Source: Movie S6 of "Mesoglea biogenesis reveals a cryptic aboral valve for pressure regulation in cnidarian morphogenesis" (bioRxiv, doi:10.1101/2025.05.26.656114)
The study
The authors examine how the mesoglea, the extracellular matrix layer between the two tissue layers, is built and remodelled as the larva becomes a polyp, and how it relates to fluid pressure in the body cavity.

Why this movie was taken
It is a cavity inflation assay used to raise internal pressure artificially at different ages. A glass needle filled with a dye (fluorescein isothiocyanate, FITC, in 12 ppt artificial seawater) is inserted into the oral opening and connected to a microinjector, and inflation is increased gradually under a dissection microscope. Four parts play in sequence: larva, early transition, late transition and primary polyp; the first opens with a title card reading "Larva". No drug treatment or mutation is stated for these animals. The picture is greyscale on a pale background; dye probably appears dark, but the paper does not state the display scale. The needle marks the oral end. Methods give one image per second; no clock or scale bar is visible in the frames checked.

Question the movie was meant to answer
How do the body and the injected dye behave as the cavity is inflated, and does this differ between developmental stages?

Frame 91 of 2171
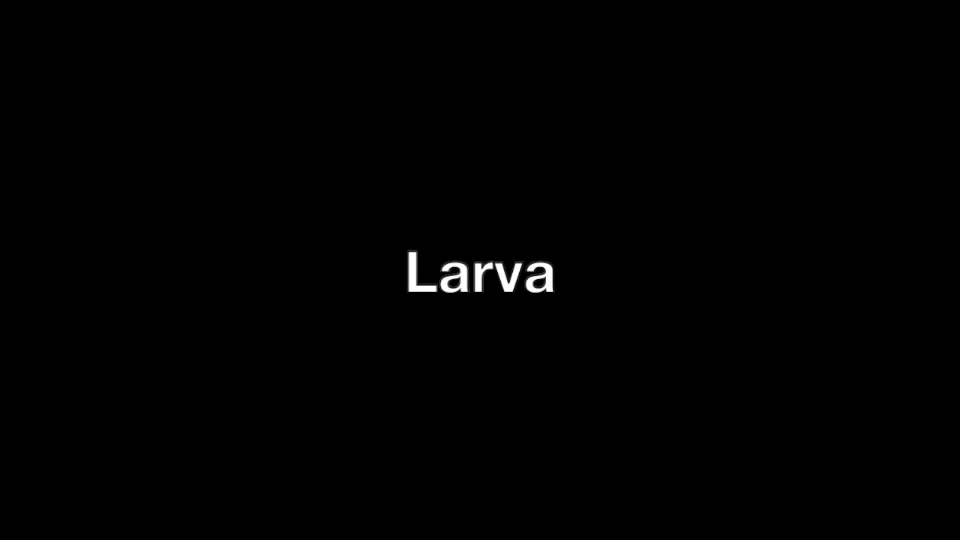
The Nematostella larva is a two-layered sac: an outer ectoderm and an inner gastrodermis, with a thin extracellular matrix, the mesoglea, between them. In cnidarians generally the mesoglea contains laminin and collagen IV basement membranes and fibrillar collagens, and it links the two epithelia mechanically. The sac encloses a gastric cavity that opens only through the mouth and pharynx. From other work, fluid in this cavity acts as a hydrostatic skeleton: muscles in the body wall squeeze against it, and its pressure helps the compact swimming larva lengthen into a tubular polyp with tentacles.

Pressure can do that work only if the wall holds fluid and yields in a controlled way, stretching without tearing. Cell junctions, the mesoglea, muscle tone and closure of the mouth probably all contribute. The assay forces dyed fluid through the mouth, so the body outline will report how far the wall stretches, and the dye will report whether fluid stays inside or escapes, through a rupture, across the wall or back around the needle. Comparing four ages asks whether these properties change as the mesoglea is remodelled.

Only the "Larva" title card is showing, so the first animal's shape, cavity volume and wall integrity before inflation cannot yet be judged.

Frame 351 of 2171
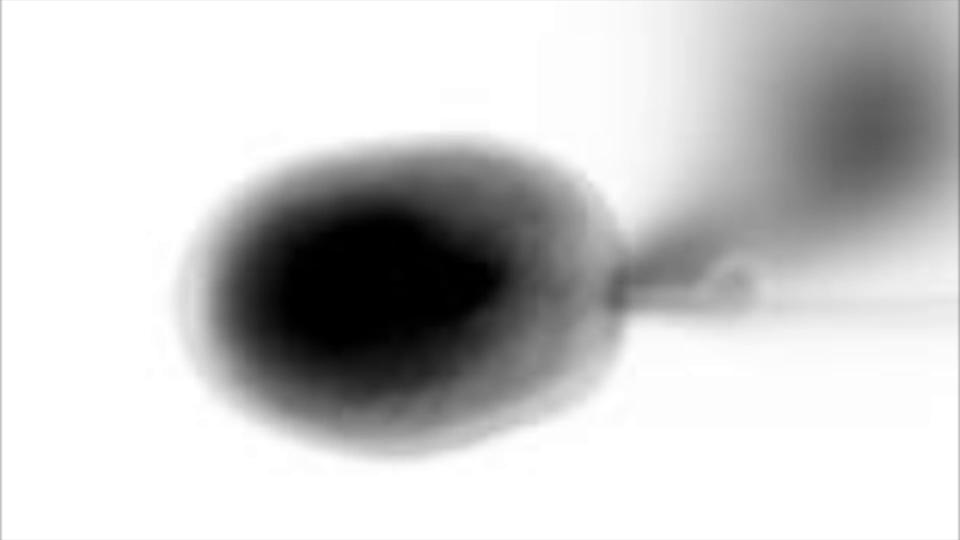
The larva's gastric cavity fills and the body wall yields, but the mouth soon becomes the outlet that limits inflation. Before injection the animal is a blunt, evenly pale oval. Dye then begins as an irregular patch in the aboral half and forms a dense core tapering toward the pharynx. By the first wisp at the mouth, length and width have each grown by about 16%, perhaps half again as much volume if the body is round in cross-section. From then on it lengthens to roughly a third over its starting length, while its width falls back to within about 5% of the initial value, so its estimated volume peaks and then slips by about a tenth.

The peak coincides with leakage, which comes in repeated puffs rather than as a steady stream. Each strong puff accompanies a darkening core, so fluid probably enters in bursts and overflows around the needle through a poorly sealed mouth. No dye jet leaves the flanks or aboral pole, so the wall seems to hold. Lengthening while girth and volume fall is a change of shape more than of filling, probably through circular muscle tension or a wall that resists circumferential stretch; this movie cannot separate these.

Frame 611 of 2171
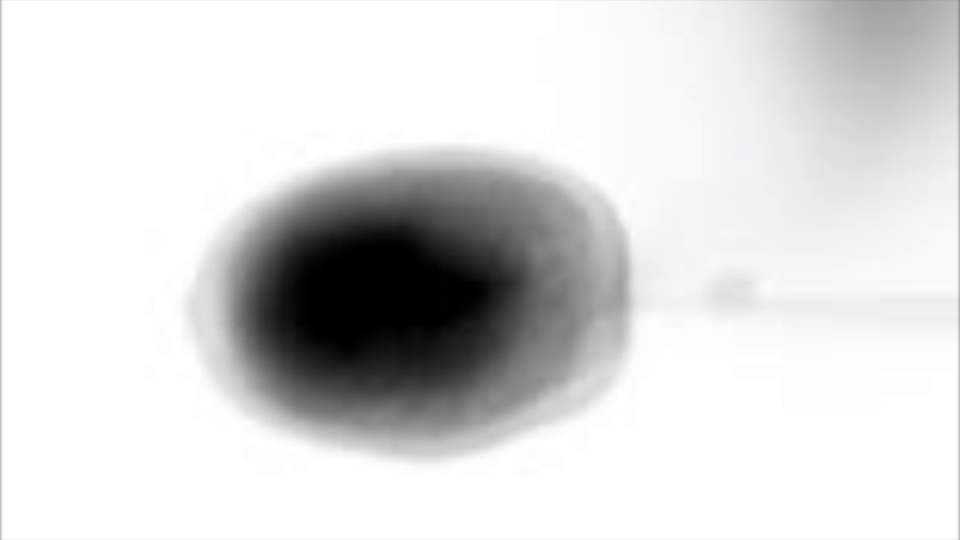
The larva narrows its aboral half, then rounds out again, and the leak at the mouth stops without the cavity emptying. As the flanks draw in, the aboral quarter loses nearly a fifth of its breadth while the widest part and the length each shrink by only about 6%. The animal becomes pear-shaped, the dye core shrinks, and roughly a fifth of the volume is lost as dye drifts away outside the mouth. Narrowing this local is probably circular muscle contraction squeezing fluid toward the mouth, though partial deflation of an unevenly stiff wall could look similar.

The puffs go on in bursts, and the later ones come as the core darkens and the body widens again, so outflow follows refilling at least as much as the squeeze. They weaken until almost no dye joins the mouth to the fading external cloud, and the larva ends about a tenth smaller in volume than at the interval's start. Either the mouth and pharynx closed around the needle, or injection dropped; without a pressure trace these cannot be separated.

A fine, curved filament appears at the aboral pole, probably the apical tuft, the long cilia of the larval sensory organ (PMC9481973). No dye leaves beside it, so the wall there appears intact.

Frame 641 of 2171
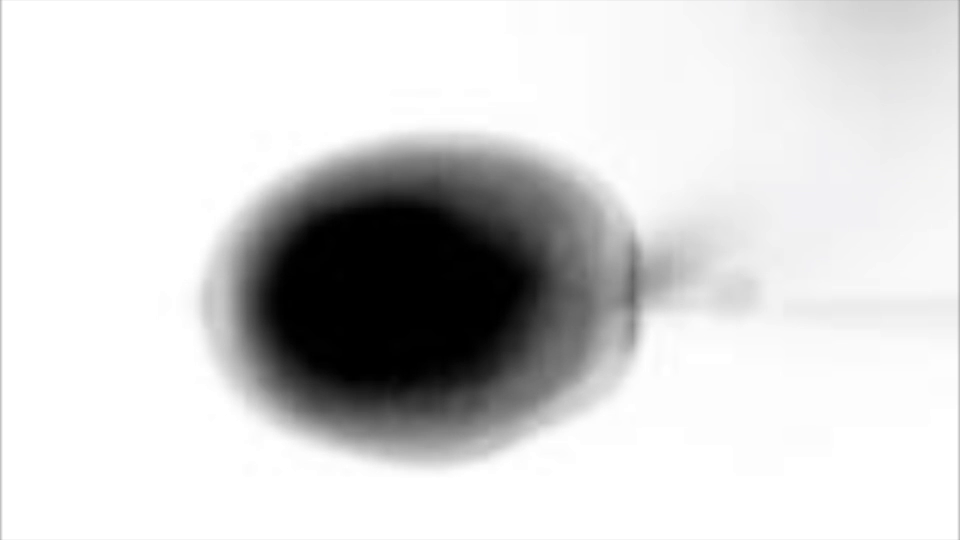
The larva's cavity refills, and the mouth again gives way as an overflow. At first the dye core broadens and darkens toward the pharynx and the flanks move outward while almost nothing leaves the mouth, so the oral seal holds against incoming fluid. A wisp then appears at the mouth and strengthens into an oblique plume, and widening nearly stops as it does. This order suggests a pressure-sensitive outlet: the lips and pharynx probably seal around the needle until internal pressure forces them apart. Active muscle relaxation could also open it.

The body gains roughly 7–8% in width with almost no change in length, perhaps 15% in volume if it is round in cross-section. This weakens the earlier suggestion that the wall is intrinsically stiffer around its circumference: circular muscle tone, relaxing after the earlier narrowing, now seems a more likely control on shape than fixed mesoglea anisotropy. No jet leaves the flanks or aboral pole, so the wall still appears intact.

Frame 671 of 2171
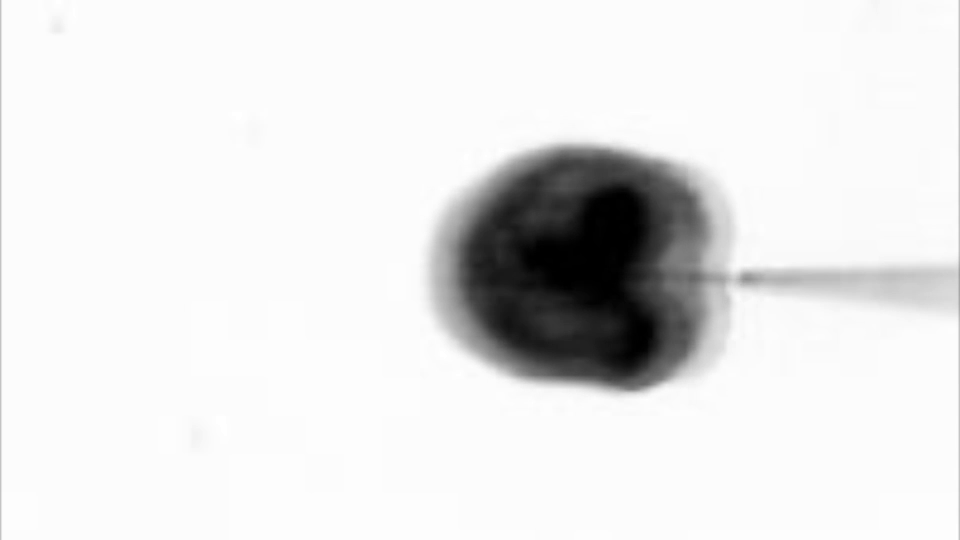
A second animal, in early transition from larva to polyp, now starts the test with dye already in its gastric cavity and a squat body, only about 1.2 times as long as wide. Its oral end is broad and dented where the needle enters, and one flank is slightly indented, so the body is probably contracted around the needle, or simply not yet under enough pressure to smooth its outline.

The dye forms separate dense lobes deep to the mouth, with paler patches between them, unlike the single core of the filled larva. At this age mesenteries, folds of gastrodermis carrying muscle, are known to subdivide the cavity, so they may be channelling the fluid; incomplete mixing or folded tissue could look the same. A paler rim marks the outer wall aborally, and no plume leaves the mouth or wall. This shows containment only at low filling, and size cannot be compared with the larva without a scale.

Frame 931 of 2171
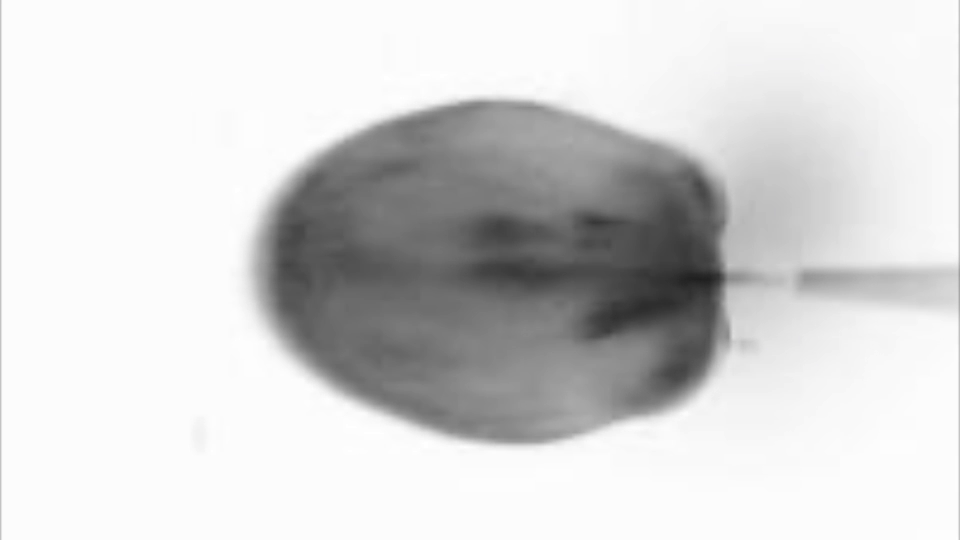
The early-transition animal accommodates far more fluid than the larva: its body lengthens by about 55% and widens by about 40%, roughly tripling in volume if round in cross-section. The pale outer rim, probably ectoderm, thins and the body becomes more transparent, as expected if folded or thick epithelia unfold and spread over the mesoglea. Part of the gain may be recovery from the contracted start, so it is not a pure measure of wall compliance.

Most growth comes before any leak; once a faint cloud appears at the mouth, expansion slows sharply, again pointing to the mouth as the overflow. The aboral half is cone-shaped at first and rounds out last, suggesting local muscle tone or stiffness that yields late. No jet leaves the wall.

The dark lobes resolve into streaks running aborally from the mouth, probably pharynx and mesenteries, so I earlier attributed too much of that darkness to pooled dye.

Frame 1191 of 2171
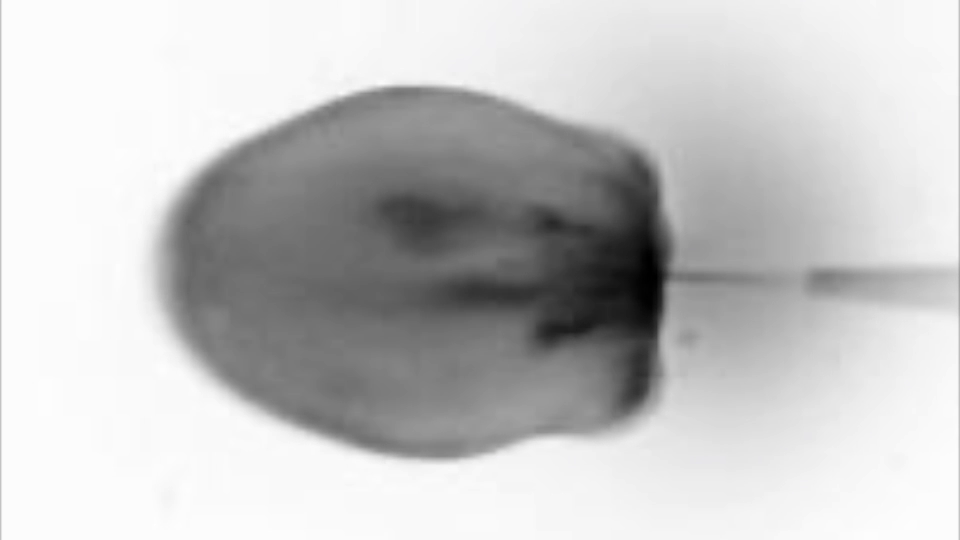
The early-transition animal stretches toward a limit at which fluid lost at the mouth roughly matches fluid supplied. Its body gains about 10% in length and 9% in width, perhaps 30% in volume if round in cross-section. About three-quarters of this comes in the first half; afterwards the outline barely changes while the cloud outside the mouth keeps darkening. No jet leaves the flanks or aboral pole, so the wall still appears intact.

The aboral cap and fine longitudinal streaks fade into an even wall, as expected if folds and thick epithelium are being drawn out over the mesoglea. Near-equal stretch along both axes gives no sign of a strongly anisotropic wall. A shallow waist persists below the oral end, probably where pharynx, mesenteries or oral muscle restrain it. The dense streaks stay converged on the mouth and travel with the body, supporting attached tissue over free dye.

The mouth also backs off along the needle toward its tip, by about a tenth of the body length and even during the plateau, suggesting an imperfect grip that pressure or a swimming animal could loosen.

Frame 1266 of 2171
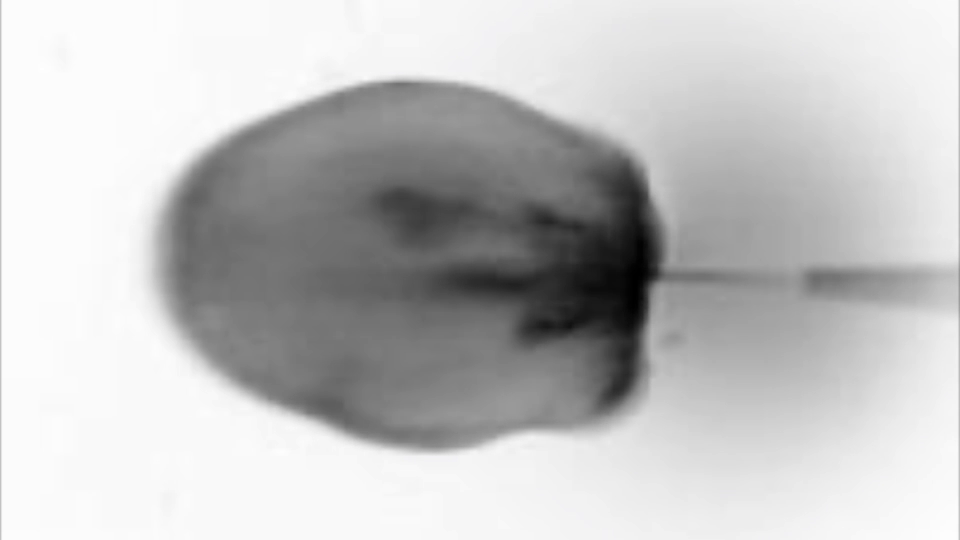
The early-transition animal holds at its stretch limit: body length and width change by no more than about 2%, a continued plateau rather than renewed expansion or collapse. The diffuse cloud outside the mouth has no distinct jet, yet it still darkens slowly and spreads, so fluid probably keeps seeping out and supply roughly replaces it. The mouth no longer slides appreciably along the needle.

What changes is local shape. One side of the oral end draws slightly aborally, tilting the oral face, and from about midway a shallow notch forms in the same flank, aboral to its bulge. With overall size steady, this suggests uneven muscle tension, perhaps local circular fibres or a mesentery's longitudinal muscle pulling on the wall; a small pressure drop letting the wall buckle, or slight rolling of the animal, could look similar. The dense streaks shift with the oral tissue, again fitting attached pharynx and mesenteries. No dye leaves at the notch, so the wall appears intact.

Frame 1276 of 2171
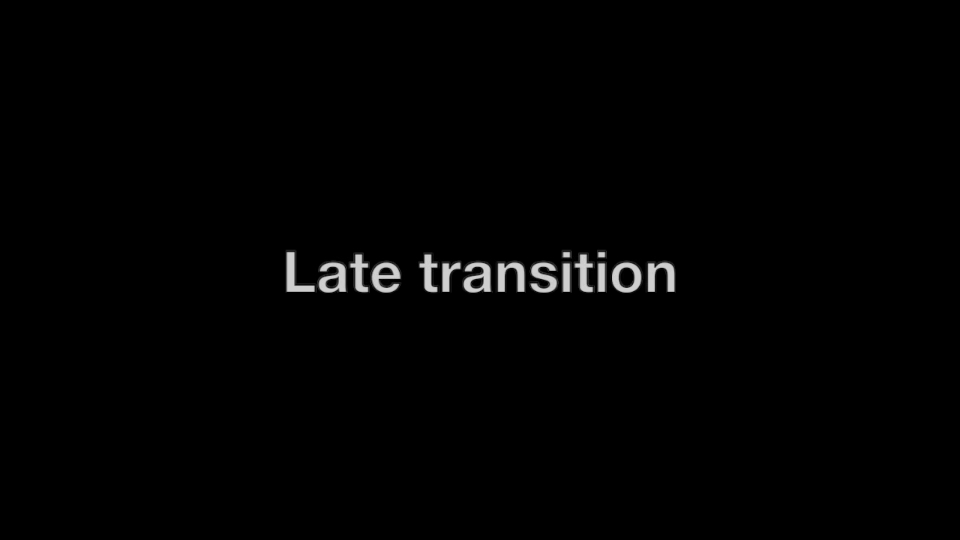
The test on the early-transition animal ends while its wall is still stretched, with no rupture or collapse seen. Because the needle is never withdrawn and pressure never visibly released, the movie cannot show whether the wall would spring back elastically or had been lengthened permanently by slippage in the mesoglea or rearrangement of its cells.

The "Late transition" card introduces a third animal, not yet visible, so nothing can be said about its wall. At this age, from other work, the body is elongating into a tube, with tentacle buds and mesenteries further developed. If mesoglea remodelling or circular muscle then restrains girth, added fluid should lengthen the body more than widen it; a uniformly compliant wall would widen as much as it lengthens, as the early-transition animal nearly did in its later expansion. The mouth's leak point will again matter, since it caps the pressure the wall experiences.

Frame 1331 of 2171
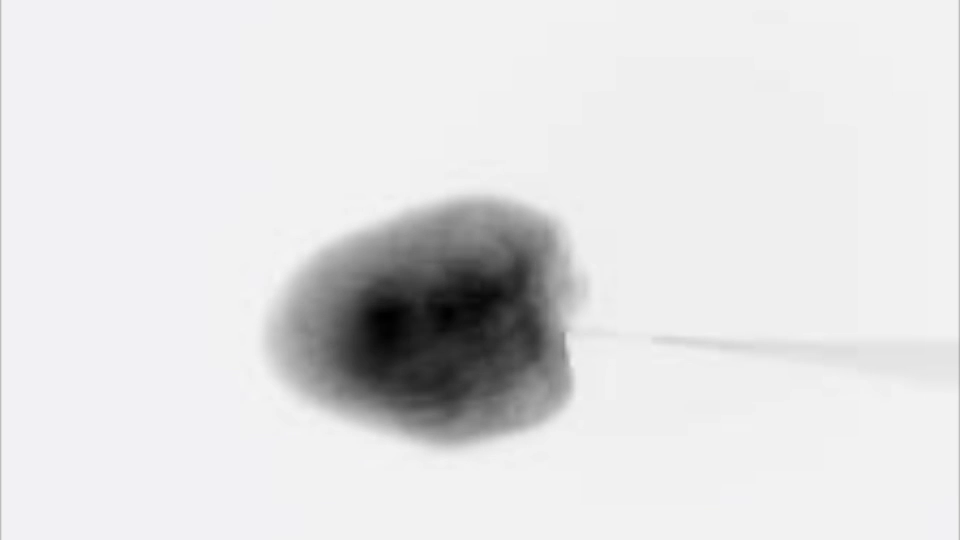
The late-transition animal takes its first dye into an initially contracted cavity, and its wall yields quickly. It starts as a squat cone with a pinched aboral half and small knobs around the mouth, probably tentacle buds. Once dye enters, a dense patch beneath the mouth and a paler pool deeper in merge into one large core, while the concave flanks fill out. Length rises about 8% and width about 13%, perhaps a third more volume if round in cross-section. No plume leaves the mouth or wall, so the oral seal holds at this filling.

Widening exceeds lengthening, so girth is not yet strongly restrained; this may be muscle relaxation or unfolding of slack wall rather than true stretch of the mesoglea. The aboral tip stays pale, as dye has not reached it or the wall there is thick.

Before injection this body was evenly pale, which confirms that dye appears dark and suggests the early-transition streaks were largely dye held along pharynx and mesenteries, not tissue alone.

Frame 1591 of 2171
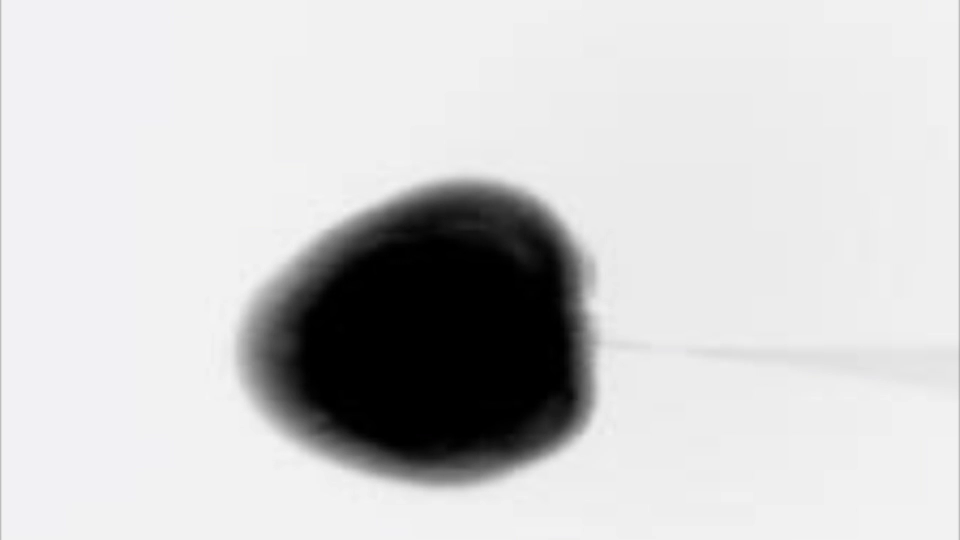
The late-transition animal keeps accepting fluid without visible loss. Its length rises about 15% and its width a little over 20%, perhaps 70–75% more volume if round in cross-section, or more than double its volume before injection. Growth is steady, only slightly faster at first, and no plume leaves the mouth or wall. At this supply rate, the lips and pharynx seal around the needle far better than the larva's did, though without a pressure trace this could also mean a softer wall that keeps pressure low.

Girth still outpaces length, so neither circular muscle nor mesoglea yet forces the tube-like elongation I said might appear at this age. The oral dent is pushed outward until the face around the needle is nearly flat, and one straight flank becomes convex, suggesting that slack or contracted wall is still being taken up. The aboral end rounds out but stays tapered, perhaps from thicker or more tensed tissue there. The dye core spreads and the paler rim narrows, consistent with epithelium thinning, although saturated dye now hides the mesenteries.

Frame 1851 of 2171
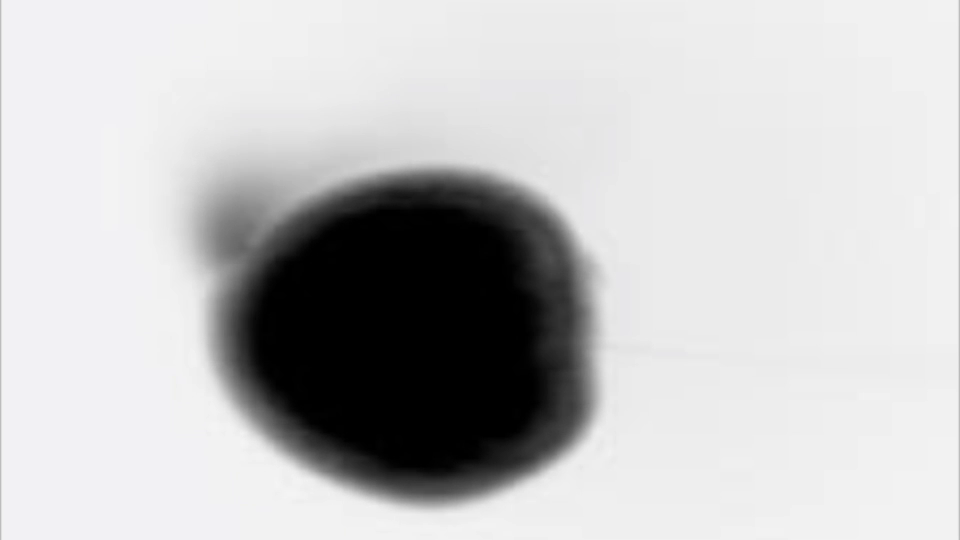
The late-transition animal now loses dye through its aboral side rather than its mouth. Growth first pauses, and the tissue nearest the mouth pales as the dye core draws aborally, probably because supply faltered or less dye reached that end. Toward the end of this pause a faint haze appears beside the aboral tip and strengthens into a dense puff, while the mouth stays clear, so my expectation that the mouth would cap pressure fails here.

The source sits slightly off the outlined tip, and the blurred plume hides the exit. An aboral pore forced open seems the likeliest outlet, seen obliquely if the animal lies tilted: a companion movie of the same study renders a pore in this species in open and closed states. A small wall tear or stretched junctions remain possible.

The body then resumes growth, gaining about 8% in length and 10% in width overall, perhaps 30% more volume if round in cross-section, without slowing clearly as the leak grows. Inflow therefore exceeds loss, and most of the wall still holds: a local outlet, not collapse. The tapered aboral end rounds out and its pale rim thins as dye spreads into it. Girth is still not strongly restrained, by muscle or mesoglea.

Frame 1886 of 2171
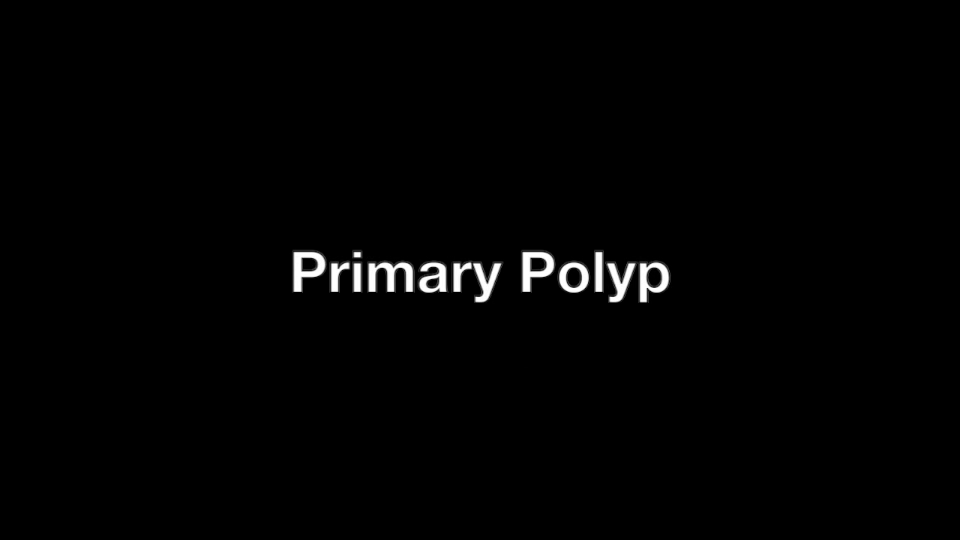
The late-transition animal stays inflated while its aboral side loses more dye. The plume beside the aboral tip darkens and spreads along the flank, yet the body still gains about 2% or slightly more in length and width, close to what I can measure. The opening therefore probably remains narrow enough for supply to match or exceed loss. A tear running through the mesoglea would be expected to collapse the cavity, so a small pinhole, parted junctions or an aboral pore fits better. The mouth shows no jet. The recording stops before pressure falls, so resealing and elastic recoil go untested.

The "Primary Polyp" card introduces a fourth animal, not yet visible. From other work, this stage has a tubular column, mesenteries and hollow tentacles continuous with the gastric cavity, so dye might enter the tentacles. An aboral leak recurring there would favour a natural pore or regional weak point over a chance injury, though one animal cannot settle it.

